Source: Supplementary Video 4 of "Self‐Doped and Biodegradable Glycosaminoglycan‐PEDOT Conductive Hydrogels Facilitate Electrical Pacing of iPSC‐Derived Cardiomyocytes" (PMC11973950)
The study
The authors make injectable hydrogels from sulfated or unsulfated glycosaminoglycans carrying side chains of the conductive polymer PEDOT, and test their electrical properties, compatibility with heart cells and degradation. Human iPSC-derived cardiomyocytes are seeded as a monolayer on the gels inside a small PDMS well with platinum electrodes.

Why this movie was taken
It is the no-stimulation baseline for the heparin-PEDOT gel (HepK-PEDOT) in the vertical electrode layout, with one electrode in the gel and the other in the liquid above. A companion video shows this gel and layout with 1 Hz pulses. Cells are from the GCaMP WTC-11 line (green calcium reporter, brighter when calcium rises), in Tyrode buffer at 37 °C, on a widefield fluorescence microscope. Single panel; the methods give 60 s recordings. No clock or scale bar is visible in the supplied frames.

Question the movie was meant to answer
What calcium activity, if any, do the cells on this gel show without stimulation, and how is it distributed in time and across the field?

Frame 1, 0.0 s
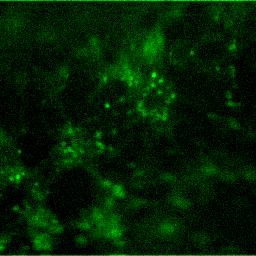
The system is a layer of human iPSC-derived cardiomyocytes resting on a soft heparin gel with conductive PEDOT side chains. In such cells, a membrane depolarisation opens L-type calcium channels, and the entering calcium triggers ryanodine receptors to release more from the sarcoplasmic reticulum. SERCA and the sodium-calcium exchanger then clear it. Immature iPSC-cardiomyocytes often start this cycle themselves, and gap junctions pass it from cell to cell, so a well-joined sheet brightens almost together. GCaMP reports the cytosolic calcium. With no pulses applied, the recording asks whether these cells fire on their own, and whether they do so as one tissue or as separate islands.

At this moment the cells hold uneven GCaMP signal in scattered clusters, some sharp and some blurred, which suggests that they lie at different depths on an uneven gel. Dark gaps, including a large rounded one between the lower clusters, probably mark gel without cells or cells with little reporter signal, so coupling across the field may be patchy. The small bright points, some arranged in a ring, could be rounded or dying cells, debris, or cells with high calcium. One frame cannot separate resting calcium, reporter level and focus from a transient, so whether any cell is firing remains open.

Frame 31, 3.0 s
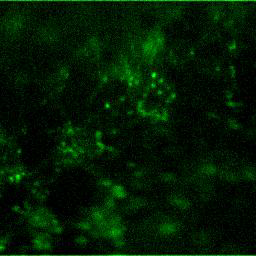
The cells fire spontaneously, and they do so together. The first frame already catches the foot of the beat: GCaMP there stands slightly above the rest level that follows, then rises across nearly the whole field to a peak at about 0.4 s. It is still raised but falling at 1.0 s, is back near rest by 1.5 s, and stays there to 3.0 s. The fast rise and slower fall fit calcium release followed by clearance through SERCA and the exchanger. Without pulses, the trigger was probably a pacemaking cell, in or beyond view, whose action potential spread through gap junctions. All regions brighten together within these few frames, so the origin and direction are unresolved.

At the peak, strands of cells appear between the clusters, so my suggestion of patchy coupling now looks too pessimistic: much of the dark area held quiet, joined cells. The large rounded gap stays dark, consistent with bare gel. Many sharp bright points barely change, which favours debris or dead cells and argues against a lamp flicker.

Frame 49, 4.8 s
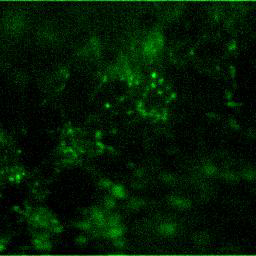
The cells fire a second spontaneous beat, again as one connected tissue. GCaMP goes from rest to bright across the field between 3.0 and 3.3 s, holds near its peak at 3.6 s, dims through 3.9 and 4.2 s, and is almost at rest by 4.5 s. The two onsets lie roughly 3 s apart, about 20 beats per minute, though two beats cannot establish regularity. In other iPSC-cardiomyocytes, weak inward-rectifier current lets HCN current and calcium cycling drive slow depolarisation to threshold; a similar pacemaker probably sets this pause.

Clusters and the thin bridges around the rounded gap light up together, so the tissue seems to be a network around holes, with bridges plausibly carrying the action potential by gap junctions. No region clearly leads, so spread is faster than this sampling resolves. The gap stays dark again, further supporting the absence of active cells there. Calcium clearance is also broadly synchronous, with no separate island firing during the pause.

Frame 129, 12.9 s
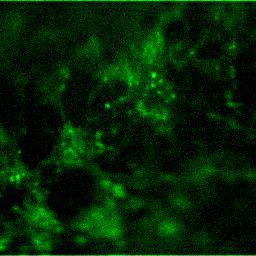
The cells keep beating without stimulation, at nearly the same slow rate and still as one connected tissue. Three beats fall in this interval, with half-rises at about 6.1, 9.0 and 11.9 s, so the cycle is 2.9 to 3.0 s, a fairly steady pacemaker near 21 beats per minute. After the beat that began at 9.0 s the cells are clearing calcium at 10.1 s, rest from about 10.8 to 11.5 s, begin to fire by 11.9 s, peak around 12.2 s and are well into recovery at 12.9 s.

This last upstroke is caught partway. At 11.9 s the strand from the upper cluster to the right rim of the gap is already lit, while the bridge on its left is hardly visible until 12.2 s. That may mean a slight conduction delay, but unequal reporter level or focus could also explain it. The same clusters and bridges take part and the gap stays dark, so neither coupling nor recovery has visibly deteriorated.

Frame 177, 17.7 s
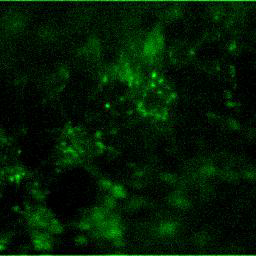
The cells complete another spontaneous beat and start the next. GCaMP is already climbing at 14.9 s, peaks near 15.2 s, drops fastest between 15.6 and 16.1 s and is back at rest by about 16.5 s. Peaks are about 3 s apart, still roughly 20 beats per minute, so the pacing source is holding steady.

The bridge on the left of the gap lags again: at 14.9 s the right strand is lit and it is barely visible, yet it could be seen at 12.9 s, late in the previous decline, when the clusters were no brighter. A weak reporter alone would not explain this, so a small conduction delay or a slower calcium transient there is more likely, though contraction could also shift focus.

From 16.7 to 17.6 s the clusters stay flat, then all lift together at 17.7 s by about an eighth of a full beat. This is the foot of the next upstroke: the cells go from a steady rest straight into release, without a slow climb of bulk calcium as the pacemaker nears threshold.

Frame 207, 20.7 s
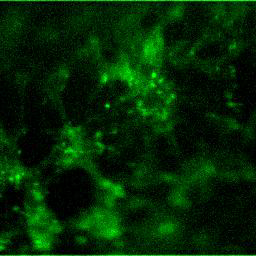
The cells fire another spontaneous beat and are already into the next. GCaMP peaks near 18.1 s, falls through 18.7 s and reaches rest by about 19.2 s, so calcium clearance still takes about a second. The upstroke at 20.7 s resembles those at 14.9 and 11.9 s, which implies cycles of about 2.9 s and a pacemaker steady near 21 beats per minute.

The bridge left of the gap trails for a third time: it is faint at 20.7 s while the right strand is bright, yet it was clear at 18.7 s with the clusters about equally bright. Such repeatability favours a fixed late or slow response there, perhaps from weak coupling or a longer conduction path. Because contraction generally lags calcium, a focus difference between rise and fall remains possible.

From about 19.4 to 20.5 s the clusters are flat, then lift together at 20.6 s. The cells again show no slow calcium climb before threshold.

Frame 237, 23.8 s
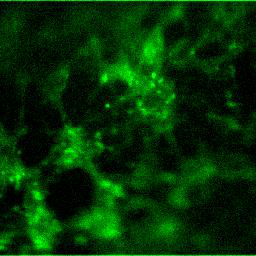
The cells complete another full cycle on their own and fire again, with no missed or extra beat. GCaMP is partway up at 20.7 s and peaks near 21.0 s; calcium clearance takes it most of the way down by 21.7 s and to rest by 22.2 s. It stays low until 23.4 s, then rises across the field by 23.8 s. The current upstroke looks slightly further along than at 20.7 s, and half-rises lie 2.9 s apart, still near 20 beats per minute.

During the pause the clusters show no sustained climb, only a flat baseline and then an abrupt rise. This fits a threshold-triggered action potential; any pacemaker depolarisation beforehand involves little bulk calcium or lies out of view.

The bridge left of the gap is again faint at 23.8 s beside a bright right strand, yet was distinct at 21.2 s. It therefore does become active, and a late response remains plausible, but sampling every half second cannot measure the delay or exclude motion.

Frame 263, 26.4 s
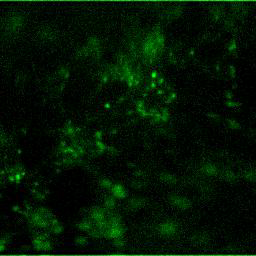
The cells finish another spontaneous beat and then rest together, ready for the next trigger. GCaMP rises a little further from 23.8 s to its peak at 24.0 s, loses most of its gain by 24.7 s and is near baseline by 25.1 s. The steep early fall with a small tail fits rapid calcium removal, probably mostly by SERCA, which slows as cytosolic calcium runs low. From 25.5 to 26.4 s the clusters stay flat and no island fires alone, so the quiet phase is shared and still shows no calcium climb. The peaks at 21.0 and 24.0 s keep the cycle at about 2.9 s.

The bridge left of the gap is again clearest at the peak and nearly vanishes at rest, while the clusters keep some signal, perhaps because more cells overlap there. The tissue also appears to contract: the lower edge of the ring of bright points is drawn inward by about a twentieth of the ring's width during the beat and returns at rest, while isolated points elsewhere hardly move. Such local pulling keeps motion, sideways or vertical, as a possible part of the bridge's changing look.

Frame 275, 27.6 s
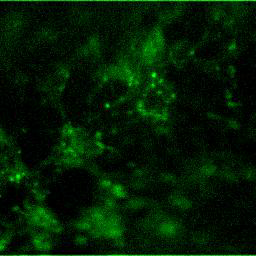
The cells fire another unprompted beat, resolved finely enough to show how unequal its two halves are. Within about 0.2 s of rest, GCaMP is already well up across the whole field at 26.6 s. It peaks near 26.9 s, falls slowly through 27.2 s, then faster, with only about a quarter of its gain left at 27.6 s. Such a fast start suggests near-simultaneous L-type entry and ryanodine-receptor release; the slow early fall probably means that release and entry still offset removal, or that GCaMP unbinds calcium slowly. The cycle remains just under 3 s.

At the peak, a thin strand of cells links the middle cluster with tissue above, offering a plausible path for gap-junction conduction. The bridge left of the gap is faint at 26.6 s but clear at 26.8 s, so any lag is probably within about 0.2 s. It looks thinner during the decline, which keeps contraction or focus change in play beside a true delay.

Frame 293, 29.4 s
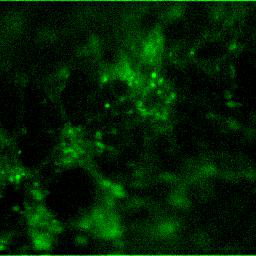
The cells complete clearance, rest together and fire again unprompted. GCaMP keeps falling from 27.6 s and only a trace of the beat is left by about 27.8 s, 0.9 s after the peak; the last faint tail is gone by 28.2 s. The clusters then stay flat to 29.1 s, with no island firing alone, and by 29.4 s the whole network is rising. The previous upstroke was caught at 26.6 s, so the cycle is still just under 3 s, as expected if one pacing source drives the coupled tissue.

The two sides of the gap differ in phase. The right strand is bright during this upstroke but was faint in the late decline, whereas the left bridge shows in that decline and is barely visible now, although the clusters are brighter. A thin strand in the upper cluster follows the left bridge. This suggests cells with early, brief transients beside cells that join later. Contraction shifting different strands through focus could produce the same pattern, so a conduction delay remains unproven.

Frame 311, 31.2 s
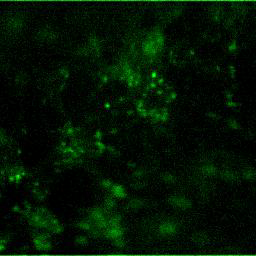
The cells finish the beat that was starting and return to rest together, with no extra firing. GCaMP peaks near 29.7 s and dips only slightly by 30.0 s. It falls moderately by 30.3 s, then sharply by 30.6 s, and reaches baseline around 30.9 to 31.2 s. Calcium is thus held high before removal, probably by SERCA and the exchanger, dominates; slow calcium unbinding from GCaMP may lengthen this shoulder. The last peak was near 26.9 s, so the cycle remains just under 2.9 s.

Both sides of the gap are lit from 29.7 to 30.3 s and both are lost by 30.6 s, so they share most of the transient. The left bridge still joins late and looks thin at 30.3 s, leaving a small delay or focus change possible. Strands around a smaller hole in the upper right tissue also light and fade with the clusters, extending the coupled network there.

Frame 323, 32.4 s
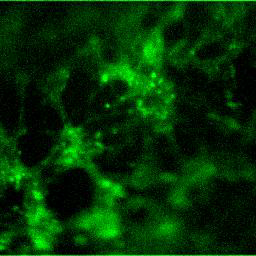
The cells rest together, then fire another unprompted beat whose very start is caught. GCaMP stays flat from 31.2 to about 32.0 s, lifts slightly in clusters on both sides of the gap and in the upper tissue at 32.2 s, then surges across the field by 32.4 s. The weak beginning is probably the first L-type entry and release sampled just after threshold; the surge fits calcium-induced release amplifying it. A brief pre-threshold rise in the cells is possible, but the preceding flat rest argues against a long calcium ramp. Onset follows the previous one by roughly 3 s, so pacing remains steady.

No cluster clearly starts first, so the pacing site is still hidden and conduction unresolved. The right strand is faintly visible by 32.2 s and bright at 32.4 s, while the left bridge is dimmer but now distinct. It therefore joins early in this beat, leaving room only for a short delay, or simply a thinner or less focused strand.

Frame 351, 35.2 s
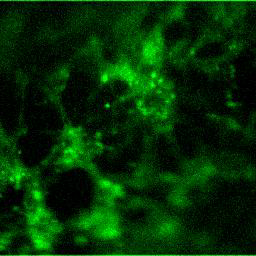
The cells hold this beat's calcium high, clear it together, rest and fire again unprompted. GCaMP is still near its maximum at 32.9 s, loses most of its gain by 33.3 s and is close to baseline at 33.8 s. It stays there to 34.7 s, with no island firing alone, then rises across the whole field by 35.2 s. The upstrokes at 32.4 and 35.2 s are at a similar stage, so the cycle is still about 2.8 to 2.9 s. Long rests with full recovery give SERCA time to refill the stores, which probably helps keep successive transients similar.

During rest, the diffuse cytosolic signal in the ring beside the upper cluster fades, but its sharp points persist; at each beat the tissue around them lights again. Probably debris or dead cells lie among living, coupled cells.

The left bridge is again dim early and thin and sharp later, which still cannot separate delay from contraction or focus.

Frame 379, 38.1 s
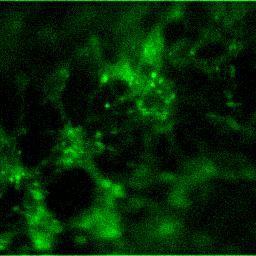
The cells finish another unprompted beat, recover together and fire again on schedule. GCaMP stays high from 35.2 to 35.7 s, falls steeply by 36.1 s, nears baseline by 36.6 s and remains flat to 37.7 s, with no island firing alone. The whole network is rising again at 38.1 s, slightly less advanced than at 35.2 s, so the cycle is about 2.9 s and the pacing source shows no clear drift.

The left bridge is faint at 38.1 s beside a bright right strand, but was plainer at the later stage caught at 35.2 s. Thin strands in the upper left tissue also rise a little late, whereas those around the small hole at upper right keep nearly in step with the clusters. A lag is therefore neither special to the left bridge nor shared by every thin strand. A local conduction block is not needed to explain it; slower transients in those cells, a longer path to them or movement through focus remain possible.

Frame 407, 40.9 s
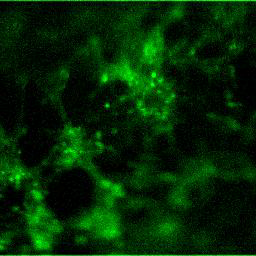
The cells complete another unprompted beat and start the next, with no missed or extra firing. GCaMP rises from 38.1 s to a peak near 38.4 s, is well into its fall by 39.0 s and is almost at rest by 39.5 s. It stays flat across the clusters to 40.7 s, then rises throughout the network by 40.9 s. Counting from the first onset, 14 cycles of about 2.9 s have passed. Such steadiness suggests that one dominant pacing source keeps the sheet entrained.

Each transient fills over a second of this cycle and stays above half its height for about 0.9 s, so 1 Hz pulses would probably require faster calcium clearance or leave recovery incomplete; cardiac transients generally shorten at higher rates.

The left bridge is dim at 40.9 s but stands out at 39.0 s, when the clusters are dimmer, as does a thin strand farther up. Each strand's own signal is about equal at the two times, so what differs is its timing against the clusters: a late start, different calcium kinetics or contraction shifting focus would fit.

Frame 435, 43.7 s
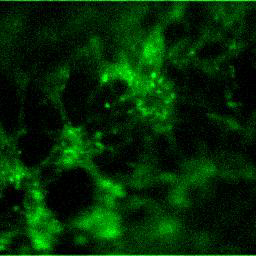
The cells complete one more unprompted beat, recover together and start the next. GCaMP climbs from 40.9 s to its peak near 41.2 s, has lost much of its gain by 41.8 s, is almost at rest by 42.3 s and stays low through 43.2 s before the whole network rises again by 43.7 s. This upstroke is at a slightly later stage than at 40.9 s, and the cycle is about 2.8 s.

The clusters show no second rise during the pause. In overloaded cardiomyocytes, the sarcoplasmic reticulum can release calcium between beats, so this quiet rest argues against marked overload, although brief local releases could escape this sampling.

The left bridge is most distinct at 41.4 s, fades with the clusters by 41.8 s and is already visible, though diffuse, at 43.7 s. It does not clearly outlast its neighbours here, which weakens my case for a slower transient; contraction altering focus could still explain its sharper look at the peak.

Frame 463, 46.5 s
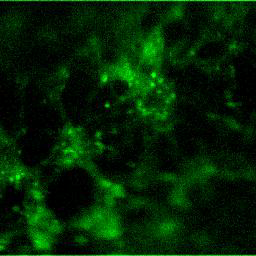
The cells complete another unprompted beat, rest together and begin the next. GCaMP rises from 43.7 s to its peak near 43.9 s, is still high at 44.2 s, has fallen far by 44.6 s and is near rest by 45.1 s, where it stays to 46.2 s with no island firing alone. By 46.5 s the network is lit again, less strongly than at 43.7 s; the cycle is 2.9 s and the pacing source remains steady. In cardiomyocytes, such repeatable full recovery usually means that each beat's calcium entry and release are balanced by reuptake and extrusion.

The bridge left of the gap is barely visible at 46.5 s, clear at 44.2 s and nearly gone by 44.6 s, so again it does not outlast the clusters. A thin strand beside the upper cluster still shows at 44.6 s but is not distinct at 46.5 s, although the cluster is then brighter. Thin strands thus do not all share one slow time course; contraction shifting each through focus, or differing calcium kinetics, would explain this.

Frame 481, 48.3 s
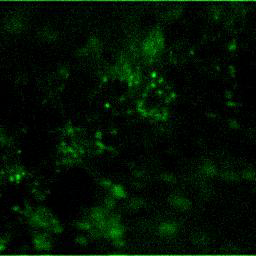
The cells complete another unprompted beat and settle into a shared rest. GCaMP rises from 46.5 s to its peak at 46.8 s and slips only slightly by 47.1 s. It falls moderately by 47.4 s, drops most sharply by 47.7 s and reaches baseline around 48.0 s. This plateau-then-fall shape repeats the beat that peaked at 29.7 s almost step for step, so release and reuptake, probably mainly by SERCA, have not visibly slowed. Six cycles between those peaks give about 2.85 s each, near 21 beats per minute. That is slightly quicker than the roughly 2.93 s between 11.9 and 23.7 s, so the pacemaker may be speeding up a little, with no sign that the beats themselves are failing.

A small bright cell on the left rim of the gap loses nearly all its signal by 48.0 s, while one on the right rim keeps some. Resting calcium, reporter level or focus could differ between them. At similar cluster brightness, the right strand is clearer during the rise (46.5 s) and the left bridge slightly clearer during the fall (47.4 s), so their asymmetry persists, with contraction or calcium kinetics still possible causes.

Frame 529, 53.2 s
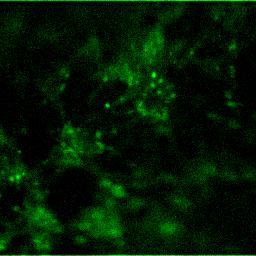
The cells keep beating on their own as one network, with no visible loss of rhythm or recovery. One beat rises at 49.4 s, peaks near 49.6 s and is finishing its decline at 50.3 s; the cells stay near rest from 51.0 to 51.9 s. The next rises by 52.1 s, peaks around 52.4 s, slips slightly by 52.8 s and has lost most of its gain by 53.2 s. With the peak at 46.8 s, these give two cycles of about 2.8 s. The brief plateau and steep fall are unchanged, so calcium release and removal look stable.

The small cell on the left rim of the gap goes dark at rest and lights again by 52.1 s, so it is a living, coupled cell. It and the lower left cluster are active then, while the left bridge is still faint. Tissue at both ends of the bridge therefore does not wait for it, which further weakens slow conduction through that bridge as the route between them; excitation probably has other paths.

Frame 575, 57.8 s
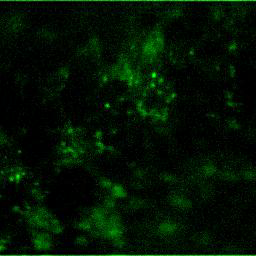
The cells fire one more unprompted beat as a single network, rest, and are just starting the next. GCaMP is rising across the field at 55.0 s, peaks near 55.3 s, dips at 55.7 s, falls sharply by 56.0 s and is close to rest by 56.4 s. The peak follows the last by about 2.8 s. Nineteen cycles of 2.9 s have passed since the first onset. One stable pacing source near 21 beats per minute therefore remains the simplest explanation, and 1 Hz capture would have to nearly triple this rate.

The clusters stay flat from about 56.8 to 57.7 s, without any island firing, then all lift slightly together at 57.8 s. This is the first step of another upstroke, so the cells again pass from a steady rest straight into release; no dip below rest or slow refilling of cytosolic calcium precedes it.

The left bridge again trails the right strand at 55.0 s, then fades with the clusters by 56.0 s, so its cause stays unresolved.

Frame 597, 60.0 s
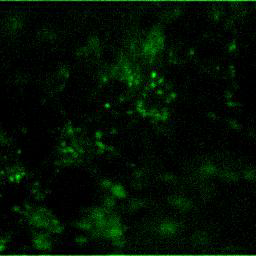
The cells fire a last unprompted beat as one network and end the recording at rest. GCaMP rises from its foot at 57.8 s to its high by 58.2 s, slips slightly by 58.5 s, has lost most of its gain by 58.9 s and is near baseline from 59.3 s, staying there to 60.0 s. This peak follows the last by about 2.9 s. Twenty cycles averaging 2.9 s now span the minute. The clusters' rise at each beat is as large at the end as at the start, so release and clearance show no rundown. The resting signal, however, has sunk steadily by about two fifths, more likely from fading of diffuse background fluorescence than from the cells, although a fall in resting calcium is not excluded. No island fired alone in any rest that could be resolved, so one pacing source driving a gap-junction-coupled tissue remains the best reading. Its location, and any contribution of the conductive gel to that coupling, cannot be judged from this movie alone.

The left bridge is already clear at 58.2 s, still clear at 58.5 s and nearly lost by 58.9 s, so it belongs to the shared beat. The rounded gap stays dark to the end, as expected for cell-free gel.

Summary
The human iPSC-cardiomyocytes on this heparin-PEDOT gel beat by themselves as one connected network. Each beat probably starts at a pacemaking site, in or beyond view. The action potential would spread through gap junctions, open L-type channels and trigger ryanodine-receptor release, and SERCA and the exchanger then clear the calcium. GCaMP rises across the field in about 0.26 s, stays above half its height for about 0.9 s, falls steeply and is within a few percent of rest about 0.9 s after the peak. The sheet then stays flat until the next beat, with no slow climb before it.

The whole recording holds 21 transients, the first already starting in the first frame and the last at about 58 s. The 20 intervals average 2.9 s, or 21 per minute, and range from 2.8 to 3.1 s, with no missed or extra beat. Clusters, strands and bridges take part, while the rounded gap stays dark, as expected for bare gel. Most sharp points in the ring persist through rest, probably as debris or dead cells; the ring's lower edge is drawn inward at each beat, so the tissue probably contracts.

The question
The movie answers this clearly for rhythm and mostly for distribution. Without stimulation, the cells fire regular spontaneous transients at about 0.35 Hz, near-synchronously across all visibly active tissue. The active upstrokes at 20.7 and 43.7 s against rest at 31.2 and 60.0 s show the field-wide change, and the finely sampled beat at 26.4 to 27.6 s its speed. No island was seen firing alone during rest, within the noise. Averaged over 20 beats, most tissue reaches half-rise within about 60 ms, with no clear travelling wave, so pacing site, direction and conduction speed stay unresolved. In the companion video with 1 Hz pulses, the same field follows with 60 transients about 1.0 s apart, nearly three times this rate, and each is shortened to about 0.53 s at half height. Cells on the gel without PEDOT also beat unpaced in the vertical layout, so spontaneous beating does not itself require the conductive polymer; whether the gel aids coupling still needs matched controls.

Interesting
1. The rhythm quickens slightly. The first interval is 3.1 s, the next nine average 2.91 s and the last ten 2.85 s. The cells could be warming or adapting to illumination. The trend is small and confidence is moderate. Test with longer recordings, logged temperature and varied light dose.

2. The bridge left of the gap reaches half-rise about 50 ms after the field and about 65 ms after the right strand, averaged over 20 beats, yet falls with its neighbours. The upper cluster is about 20 ms early. The right strand fades early, mostly on the side facing the gap. This could be contraction through focus, different calcium kinetics or a short delay. The pattern is sure, its cause uncertain. Test with fast voltage imaging, a calcium-insensitive reference dye and blebbistatin.

3. Resting signal sinks by about two fifths over the minute while the clusters' beat-to-beat rise holds. Baselines also sink in the three companion videos checked, so fading diffuse background is likelier than failing cells, but falling resting calcium is possible. Resting signal also differs between cells: the small cell on the gap's left rim nearly vanishes at rest, whereas neighbouring clusters keep signal. Test with ratiometric calcium imaging, confocal stacks, a cell-free gel under the same light, and troponin and viability staining.

